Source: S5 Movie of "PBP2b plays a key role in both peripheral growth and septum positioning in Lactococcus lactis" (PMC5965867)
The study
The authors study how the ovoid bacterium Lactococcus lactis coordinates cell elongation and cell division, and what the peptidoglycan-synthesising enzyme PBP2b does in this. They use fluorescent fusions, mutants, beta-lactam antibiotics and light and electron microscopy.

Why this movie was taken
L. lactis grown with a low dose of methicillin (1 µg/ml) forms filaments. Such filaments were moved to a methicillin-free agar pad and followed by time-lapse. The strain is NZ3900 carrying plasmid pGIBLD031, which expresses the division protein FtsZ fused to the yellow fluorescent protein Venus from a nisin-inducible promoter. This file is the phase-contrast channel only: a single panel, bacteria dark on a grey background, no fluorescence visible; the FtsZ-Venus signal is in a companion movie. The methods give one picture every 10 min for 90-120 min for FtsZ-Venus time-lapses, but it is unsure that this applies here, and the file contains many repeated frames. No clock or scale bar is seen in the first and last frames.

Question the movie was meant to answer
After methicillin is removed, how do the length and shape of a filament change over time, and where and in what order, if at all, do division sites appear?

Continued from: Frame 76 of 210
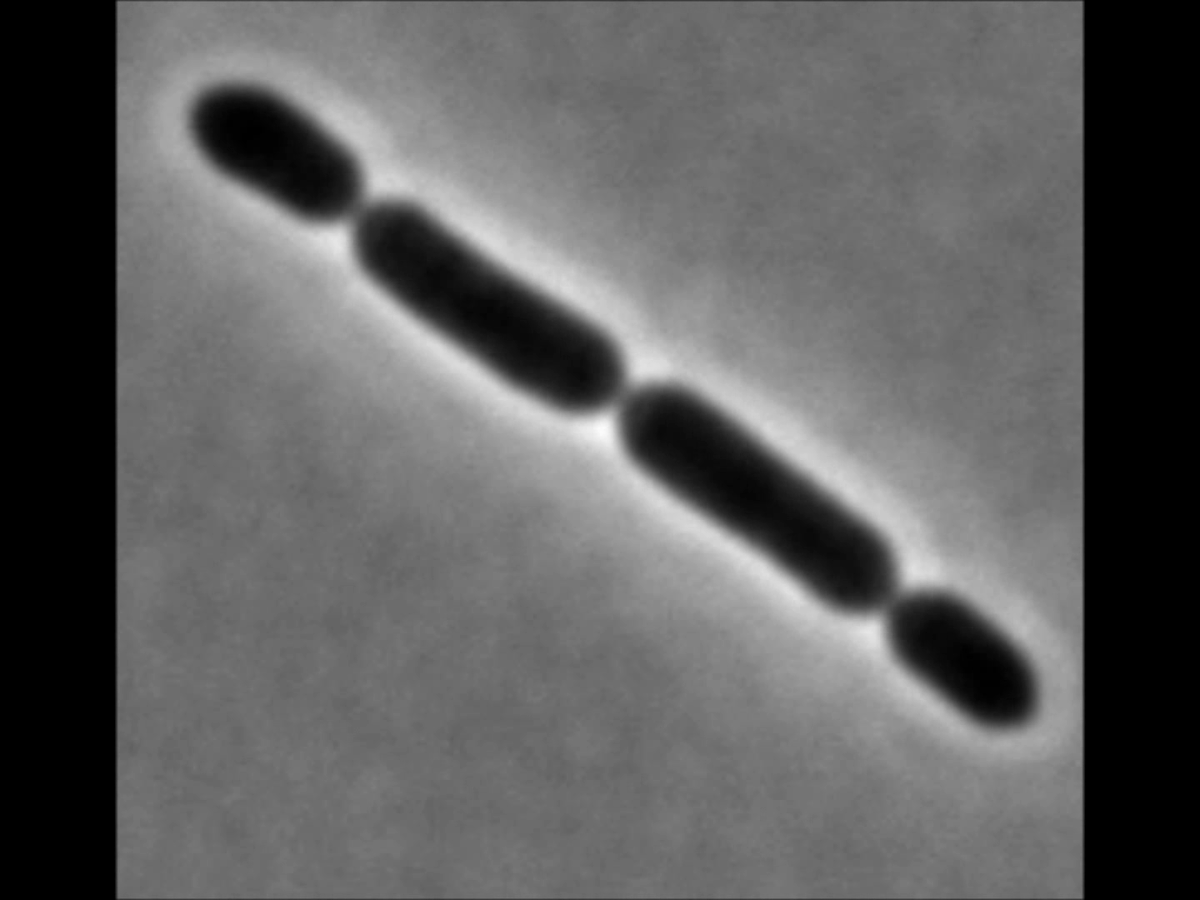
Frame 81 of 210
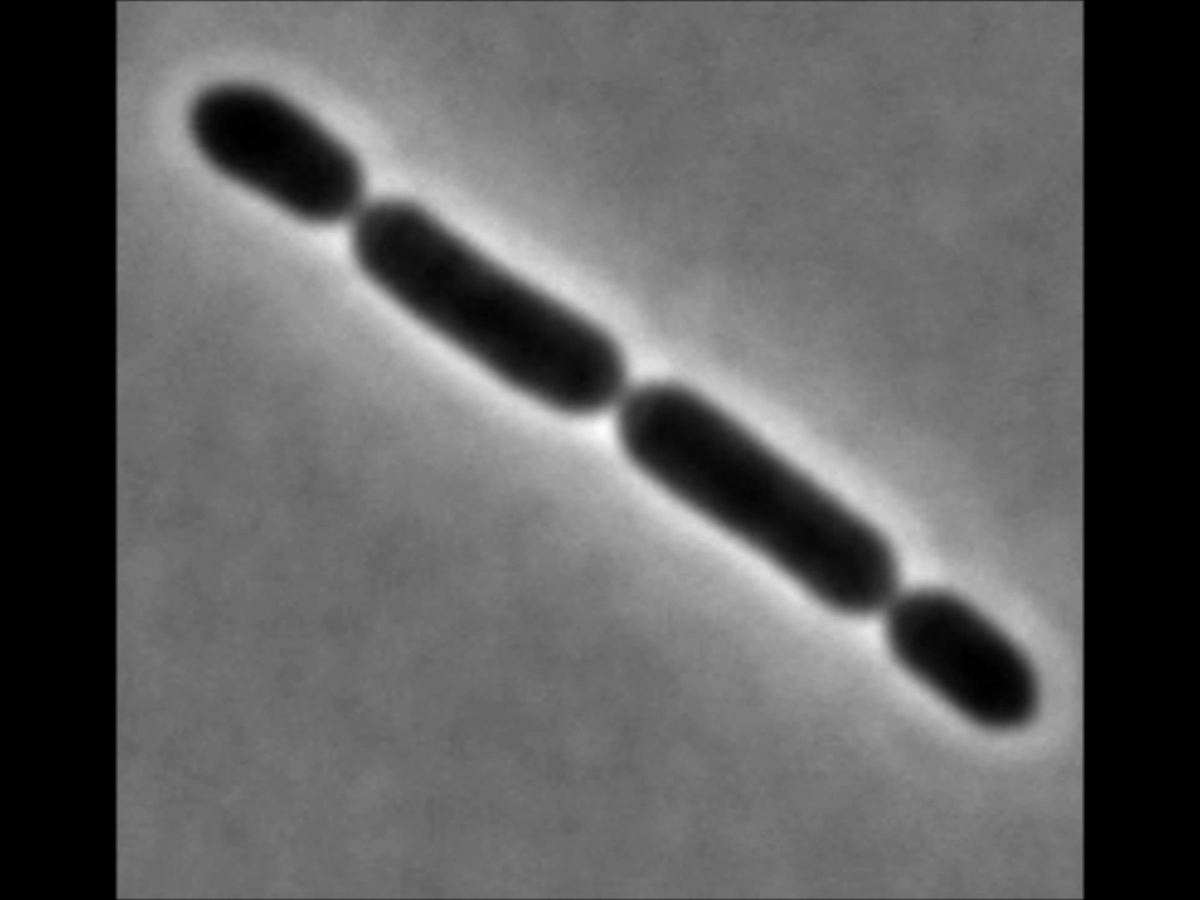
The four-cell chain has not visibly changed: each cell keeps its length, the three necks are as thin as before, and the rounded new poles still touch. As in the earlier still stretches, this is most likely one exposure repeated, so it is no evidence that elongation has slowed or that hydrolases have stopped splitting the remaining wall links.

The very slight waist in the two inner cells has not deepened either, but a repeated exposure cannot test it, so a new round of septal synthesis there remains unproven. In the next real exposure, paired notches at the centres of the inner cells would show these longer cells re-entering division ahead of the short polar ones. That would suggest that division timing follows cell length, or an already marked plane, more than time since the last split.

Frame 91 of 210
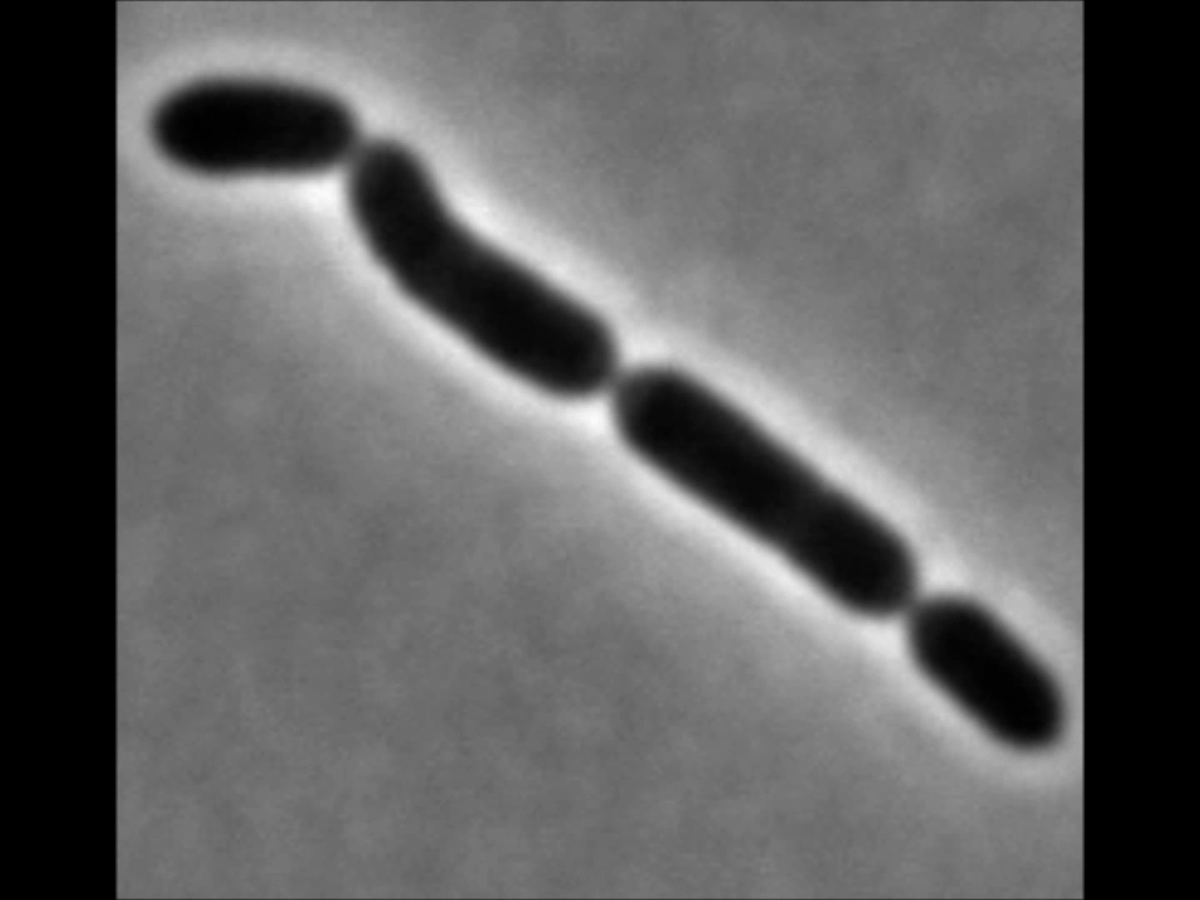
The four cells keep elongating, and the growing chain has buckled at one end, probably because friction with the pad resists its lengthening. The end cell has pivoted about its thin neck, and the inner cell beside it has bent, yet the two still touch, so remaining wall probably acts as a hinge. Summed along their axes, the cells gained about 11% at near-constant width, so elongation continues at a similar rate per step.

The other, straighter inner cell now has a shallow waist with slightly paler cytoplasm, probably a new round of septal synthesis. It lies nearer the outer neck, not at the cell centre, which corrects my "central" reading. The bend in its sister lies at a similar distance from its own outer neck; a forming septum there might favour bending, but buckling alone could indent its concave side. The companion FtsZ-Venus movie showed bands at both places before the parent filament had separated into cells. If both sites deepen, the inner cells will divide unequally, suggesting that division planes carried over from the filament, rather than each new cell's midpoint, choose the site.

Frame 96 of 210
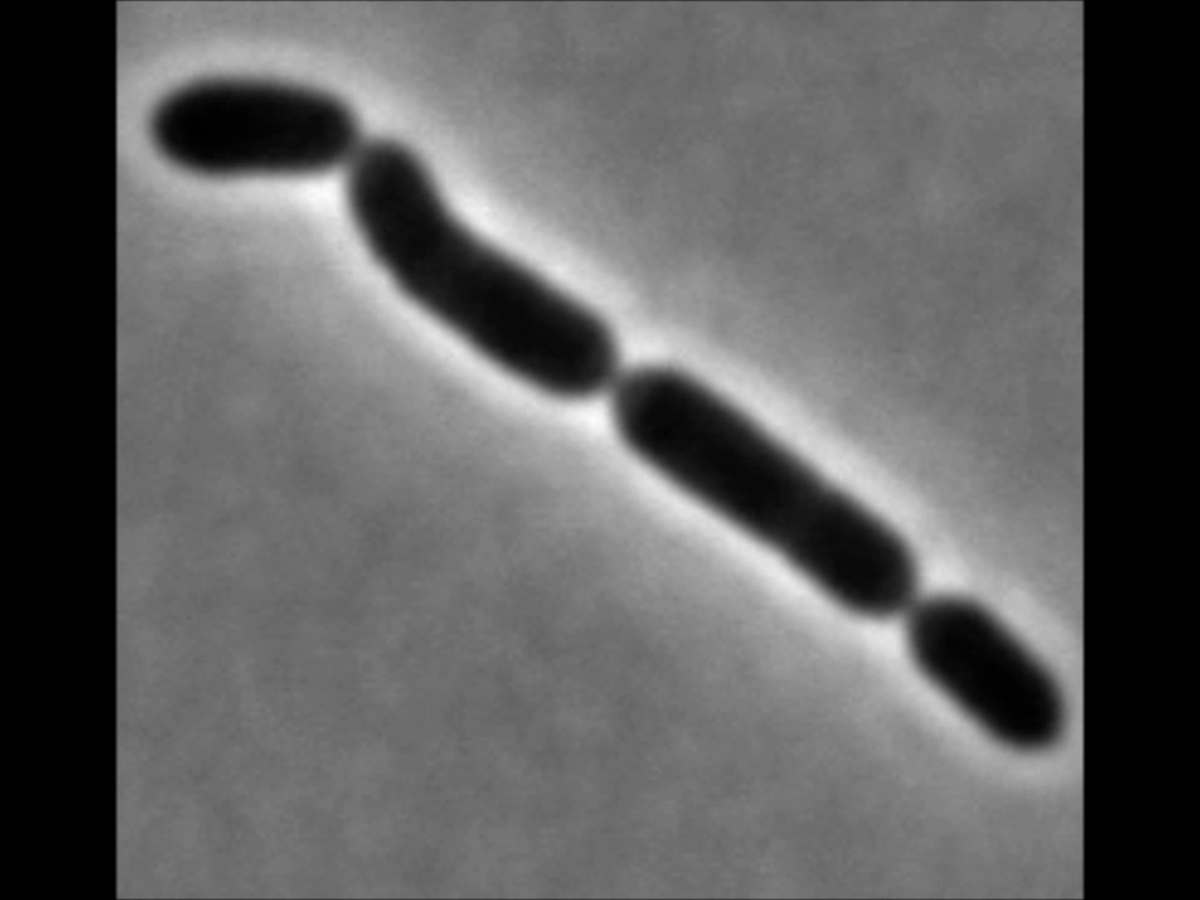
The chain has not visibly advanced. All four cells keep their lengths, the end cell is still hinged at the same angle, and the three old necks are no thinner. As in the earlier still stretches, this is most likely one exposure repeated, so it does not show that elongation or septal synthesis has paused, or that the buckled chain has reached mechanical rest.

The off-centre waist in the straighter inner cell, still shallow with slightly paler cytoplasm, has not deepened, so a new septum there remains probable but unproven. It sits a little over a third of the cell's length from the outer neck. If it closes there, the daughter beside that neck would be shorter than the present polar cells, and the other daughter slightly longer. The bent cell's indentation is also unchanged, so buckling and septation cannot yet be separated; a notch on its convex side would favour septation.

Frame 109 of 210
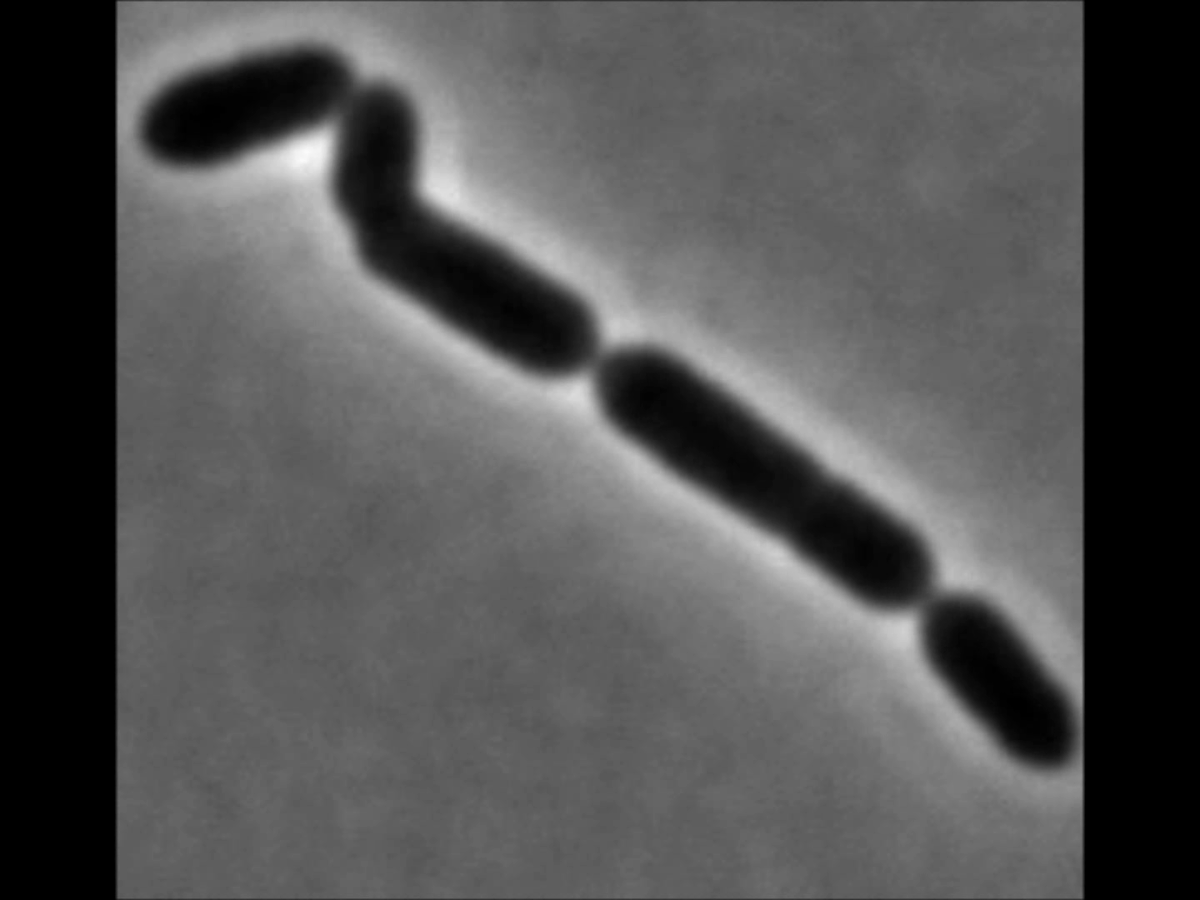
The two inner cells are now both probably dividing again, off-centre and in mirror-image positions about the filament's original middle. In the bent cell the smooth curve has sharpened into a local kink, and a notch now sits on its convex side opposite the inner angle. Buckling alone would not readily produce that notch, so it supports septal synthesis. A partly built septum probably also concentrates the bend there, although phase contrast cannot show a closed cross-wall.

In the straighter inner cell the waist has deepened slightly but still holds a broad dark bridge. Both sites lie roughly a third of the cell's length from the outer neck. This symmetry fits planes inherited from the filament better than fresh midpoint selection, although chromosome arrangement could also set the positions.

All four cells lengthened by about 10% in one step, so elongation continues during this second round. The adjoining end cell swung further round without detaching, consistent with growth pushing on a persistent wall hinge. Neither polar cell shows a clear constriction.

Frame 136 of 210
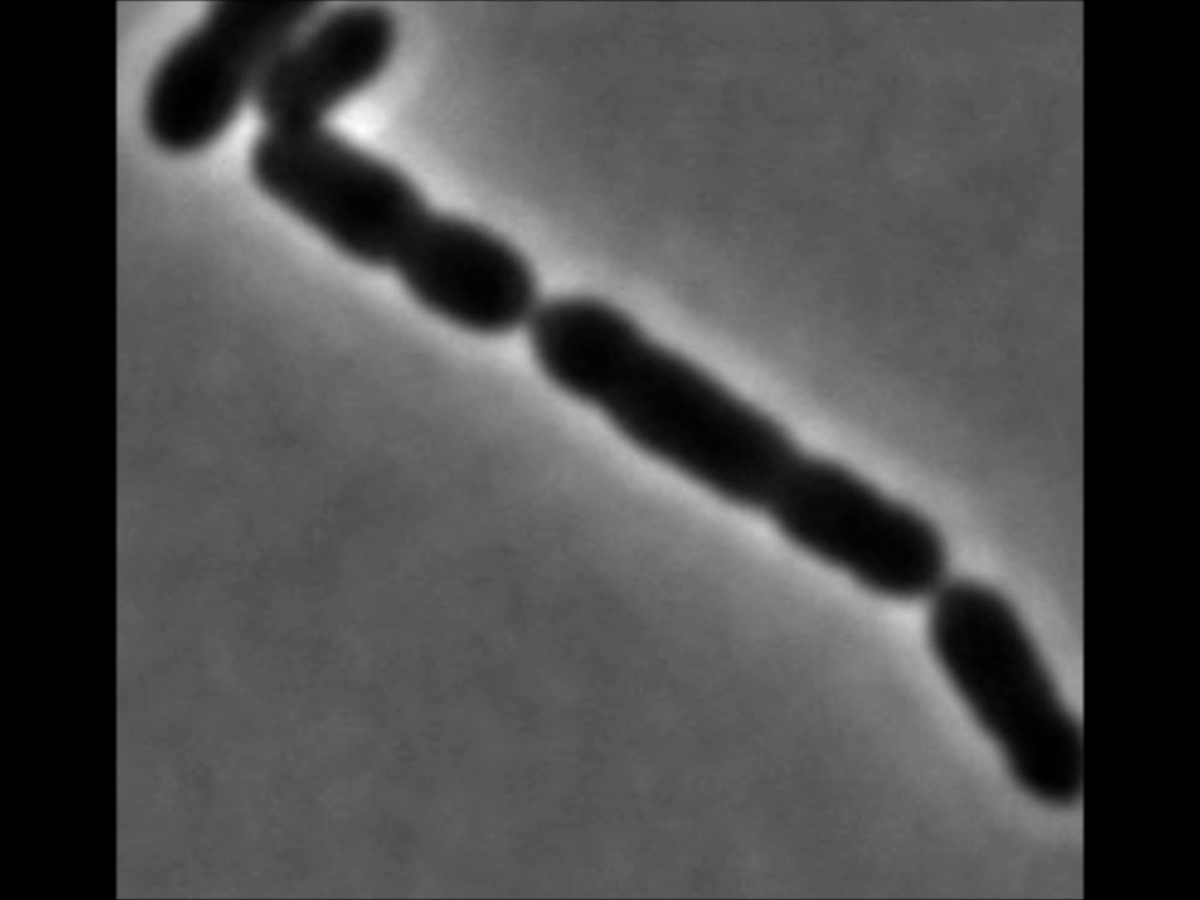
Division sites are now multiplying faster than the older ones finish, so septation rounds overlap within single cells. The kink in the bent cell has become a paired neck of about half the cell's width, still darkly bridged, confirming a division site. The inner part beyond it has gained a second constriction near its own middle, faint at first and then deeper, so the old cell is being cut into three, the middle piece longest. This late site is now about as deep as the first waist of the straighter inner cell, which was visible two exposures before it. Septation therefore runs at different speeds at different sites, perhaps because septal enzymes are unevenly shared.

The straighter cell also has a shallow new notch near the original midcell neck, and perhaps another in its outer part. The inner cells' inner-part sites mirror each other only loosely, about two-thirds and nearly four-fifths of the way from the outer necks, and they became visible one exposure apart. The companion movie shows FtsZ-Venus at both while the cells were still smooth there, so the planes were marked early. Whether growing spacing or an older pattern placed them remains open.

Both polar cells now constrict, the fully visible one shallowly and nearer its free pole. Elongation continues, about 24% over two steps in the straighter cell. The folded end has swung nearly alongside its neighbour, so its link is uncertain.

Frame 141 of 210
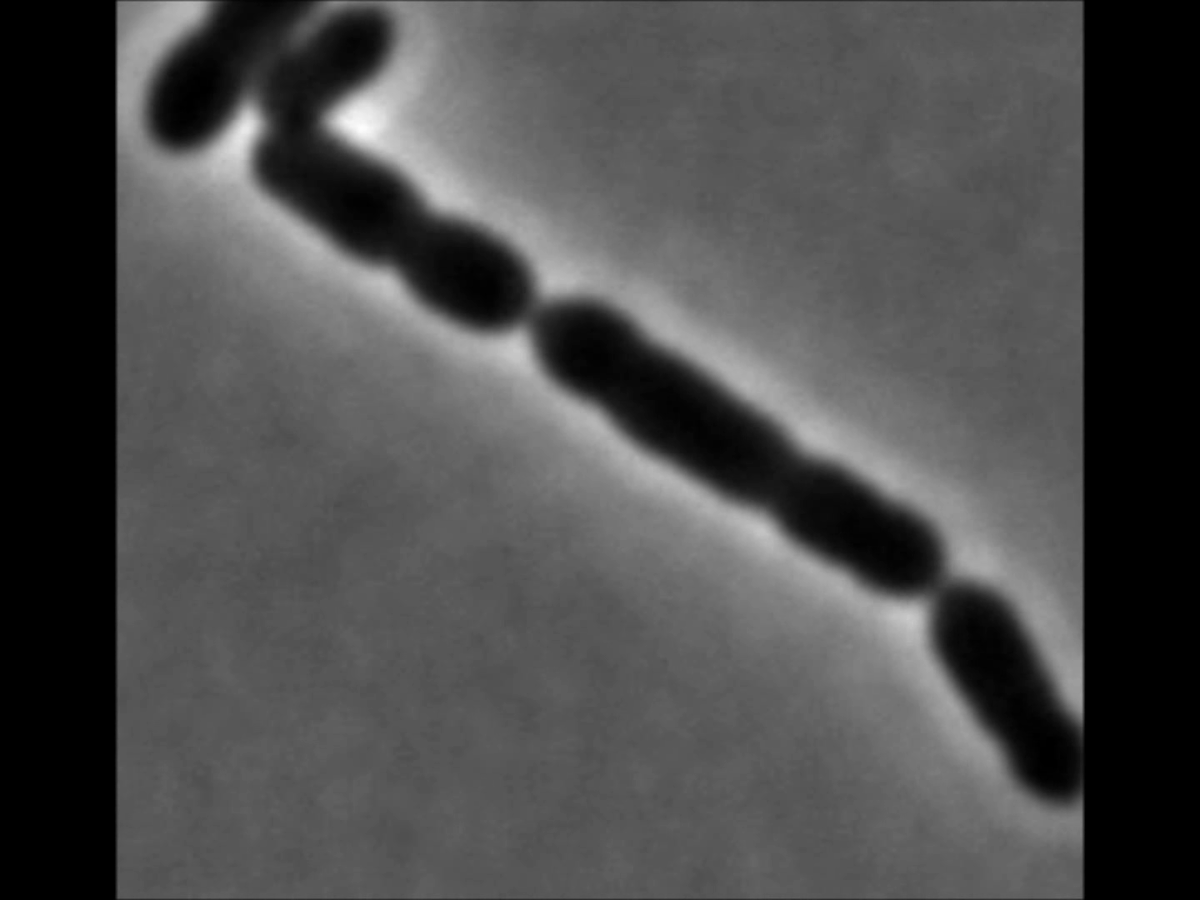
The chain has not visibly advanced: its cells keep their lengths, no constriction has deepened, and the folded end lies at the same angle. As in the earlier still stretches, this is most likely one exposure repeated, so it does not show that elongation or septal synthesis has paused.

The later site in the once-bent cell still holds a dark bridge, as does the first waist in the straighter cell, and the two remain matched in depth. A later start followed by similar depth suggests faster narrowing at the younger site, but only the next real exposure can show whether it also finishes first.

The straighter cell's shallow notches, near the original midcell neck and perhaps in its outer part, remain tentative in outline. If both deepen, growing cells are constricting at planes between existing ones; if only the first waist closes, the notches were probably slight wall irregularities.

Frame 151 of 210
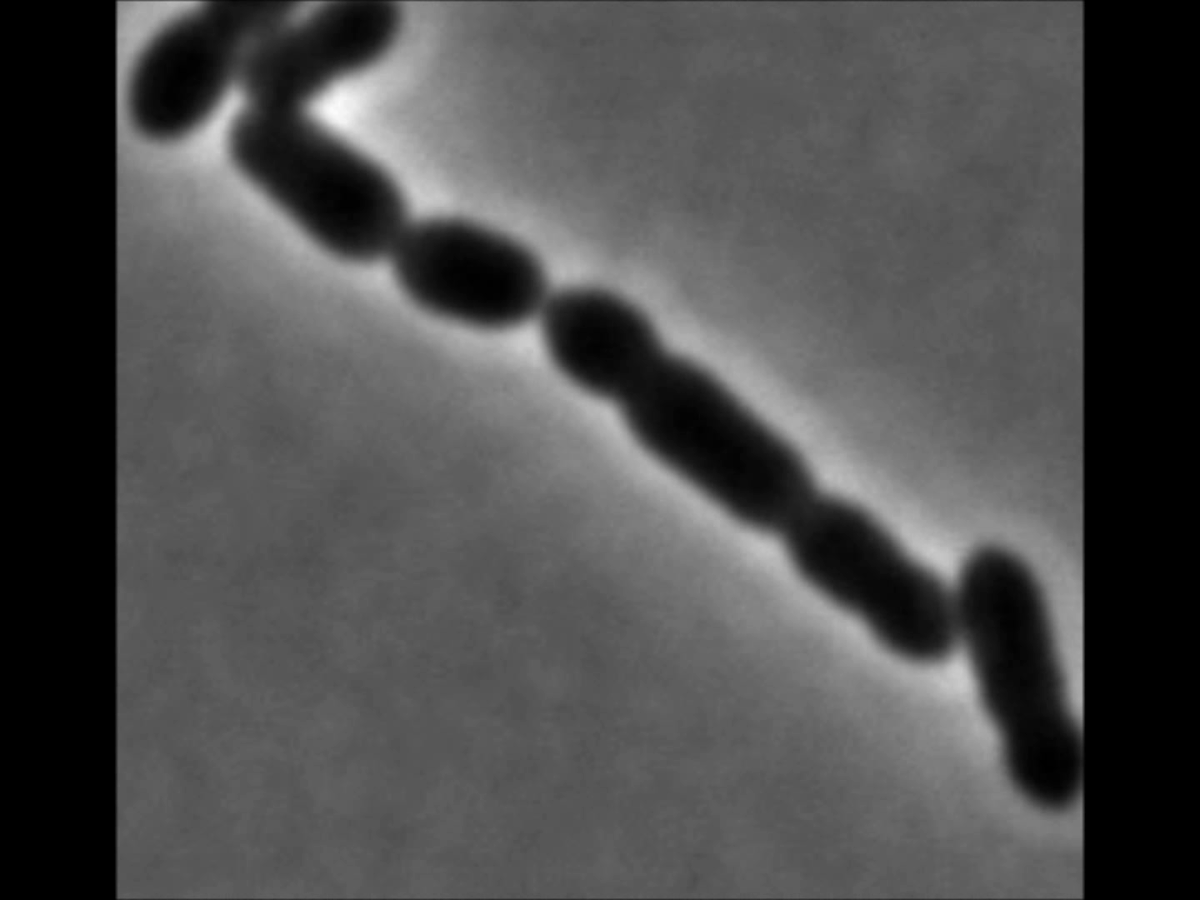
The cells are deepening several septa at once while elongation continues at about 10% in the step. The straighter inner cell's notch near the original midcell neck is now clearly paired, and the one in its outer part has strengthened, so both were genuine division sites. Its first waist has also narrowed but keeps a dark bridge, whereas the later site in the once-bent cell is now a thin, pale neck. The younger site has therefore overtaken the older waist, so order of appearance does not fix order of completion.

The straighter cell's middle segment, about twice as long as its neighbours, still shows no notch. That weakens my idea that spacing alone activates planes; carried-over FtsZ positions or chromosome arrangement remain possible. The fully visible polar cell also constricts more deeply, nearer its free pole.

That polar cell has swung so that its flank touches the neighbour's pole. The growing chain probably pushed it aside as hydrolases weakened their wall link, which may now be broken or persist as an off-axis hinge.

